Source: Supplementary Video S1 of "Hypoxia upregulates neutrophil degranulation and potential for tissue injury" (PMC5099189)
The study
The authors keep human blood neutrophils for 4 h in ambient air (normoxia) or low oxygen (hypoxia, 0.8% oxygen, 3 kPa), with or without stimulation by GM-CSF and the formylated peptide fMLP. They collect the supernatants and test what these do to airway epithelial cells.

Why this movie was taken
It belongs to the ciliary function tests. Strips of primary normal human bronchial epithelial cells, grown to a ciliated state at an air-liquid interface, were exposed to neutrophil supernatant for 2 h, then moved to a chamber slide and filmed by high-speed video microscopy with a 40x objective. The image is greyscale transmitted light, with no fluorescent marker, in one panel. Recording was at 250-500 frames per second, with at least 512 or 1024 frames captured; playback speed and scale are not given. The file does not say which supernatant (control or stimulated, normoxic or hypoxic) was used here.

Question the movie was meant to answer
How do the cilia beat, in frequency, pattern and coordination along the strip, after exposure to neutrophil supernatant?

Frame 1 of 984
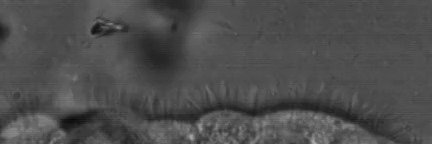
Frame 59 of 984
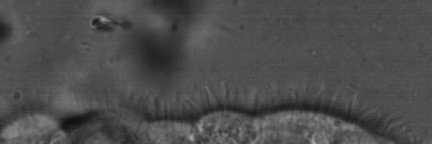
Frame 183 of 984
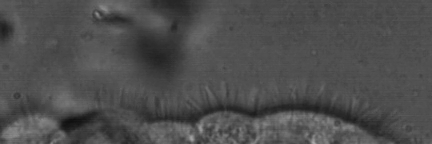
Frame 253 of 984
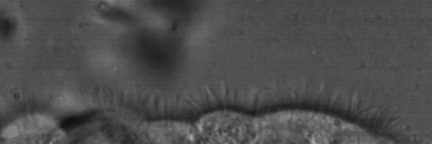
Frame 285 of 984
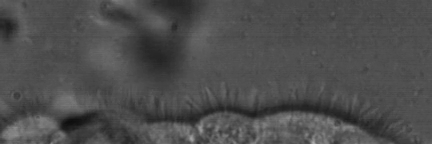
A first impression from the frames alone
Stable mosaic: a stretch of intact cilia stays arrested between actively beating neighbours. In the frames, the same straight and tilted shafts on the two domes can be recognised from start to end. The earlier notes count some 200 cycles at the fold over the same span. The static cilia remain attached and upright, and the boundary neither spreads nor recovers. General slowing by a soluble product would be expected to affect neighbouring cells more evenly, so a local all-or-none failure is the inference. The supernatant is unknown and cutting damage is an equally live cause.

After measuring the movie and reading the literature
Still cilia beside beating cilia on airway cells
On one strip of airway cells, the hair-like cilia on two cell domes stay still while cilia on both sides keep beating, a patchy loss of movement already counted as "static cilia" in healthy and asthmatic airway cells.

The observation is right for this one strip. On 2 of 2 domes (about x 200-350) the cilia are attached, upright or tilted, and still throughout the file, while the fold and far cell on the left and the shoulder on the right beat. What stopped them was not testable: there is no untreated strip, no before-and-after pair and no treatment label.

Unregistered footage misleads. Dome shafts flicker at 0.41 cycle per kept frame, but cell bodies move in the same way and the second movie has the same line, so this is whole-specimen shake. Once it is removed, variation over dome cilia (1.73-1.79 grey levels) is no higher than in open fluid (1.89), against 3.93 at the fold and 3.15 at the shoulder. Segment by segment, 14 of 15 dome segments have no beat peak and one is marginal; 8 of 8 fold and 4 of 4 shoulder segments have one. Injected tip bending of 1 pixel was found in 15 of 15 segments, but 0.3 pixel in only 8-9, so faint twitching remains possible. The fold's own peak is independent of the shake.

Some results go against the reader or against me. The left border is graded over about 40 pixels, with still and moving shafts in the same columns, so "all-or-none" is too strong. The right border shifts about 5 pixels. The score also fired on 8 of 14 dome-body segments, probably residual shake.

Uneven arrest does not count against a soluble agent, because neighbouring cells differ in health and exposure, and it does not favour one. The strips were scraped, and recordings were made at both 0 and 2 h. The second movie has quiet stretches but no resolved cilia there.

The paper reports the effect in bulk: frequency falls from about 13 to 5 Hz and dyskinetic cells rise to about 85-99% with every supernatant, while about a third were dyskinetic in medium alone. The passages read neither separate static cilia nor describe a mosaic.

Static cilia are a routine scoring class: 9% in healthy bronchial cultures, 7% in asthmatic ones, and more in asthmatic strips. A study of healthy children shows a static edge by video. The reader's refuting condition is thus met in kind, though not in matched amount.

Best reading: ordinary patchy secondary dyskinesia of unknown cause. Cell-by-cell switch-off by neutrophil products remains possible but untested.

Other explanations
Causes of the still patch (may act together): scraping or culture damage as main cause, about 45% - for: scraped strips, static cilia in untreated healthy cultures; against: untested here. Supernatant as main cause, in the more susceptible cells, about 25% - for: CBF falls and dyskinesia rises with all four supernatants; against: no label, and resting-neutrophil supernatant does the same. Not separable or both, the remainder of the 80%.
Alternatives to arrested cilia: mucus or matting holding the tips, about 10% - not excluded in transmitted light; tips look separate. Beating toward the viewer, about 4% - against: sharp shafts with SD at fluid noise. Twitching below 0.75 px per segment, about 4% - not excluded. Non-motile projections or frame strobing, about 2% together - shafts are as long as neighbouring cilia; strobing would need exact locking of all.

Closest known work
Nearest: PMC4893823 (opened, passages). Same: video microscopy of bronchial strips and scraped air-liquid cultures; cilia scored as normal, dyskinetic or static; static 9% in healthy cultures; NADPH oxidase inhibition lowers the static fraction in asthmatic strips within 1 h. Differs: no neutrophil supernatant, and no map along one edge in the passages read. Left as new: only this one edge's spatial layout.
PMC7545929 (opened, passages): healthy children, about 20% of edges with dyskinetic areas, and a video of an edge with static cilia. Differs: nasal brushings.
PMC3934921 (opened, passages): static and motile cilia observed together, mainly PCD.
PMC3607980 (opened, passages): ciliaFA, the method used here, finds static regions; ependymal cilia with pneumolysin.
PMC10527713 (opened, passages): immotile percentage counted in brushings.
PMC5364668 (opened, passages): nothing closer found.
PMC7307165 (abstract only): neutrophils lower ciliary activity in RSV-infected cultures.

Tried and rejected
Raw variance and peak-frequency maps suggested a dome beat at 0.41 cycle per kept frame: rejected as shared shake. The fold's 0.41 peak as the same artefact: rejected, coherence 0.07. Block tip tracking: rms 0.07-0.46 px, slow peaks only in 15 of 15 dome blocks. My first limit, 0.3 px, holds only for the average over the domes; the per-segment test is weaker and replaces it. "All-or-none": rejected at the graded left edge. Automatic edge tracing failed at the fold and far right, so fixed boxes were used. Absolute beat frequency not attempted: playback rate unknown.

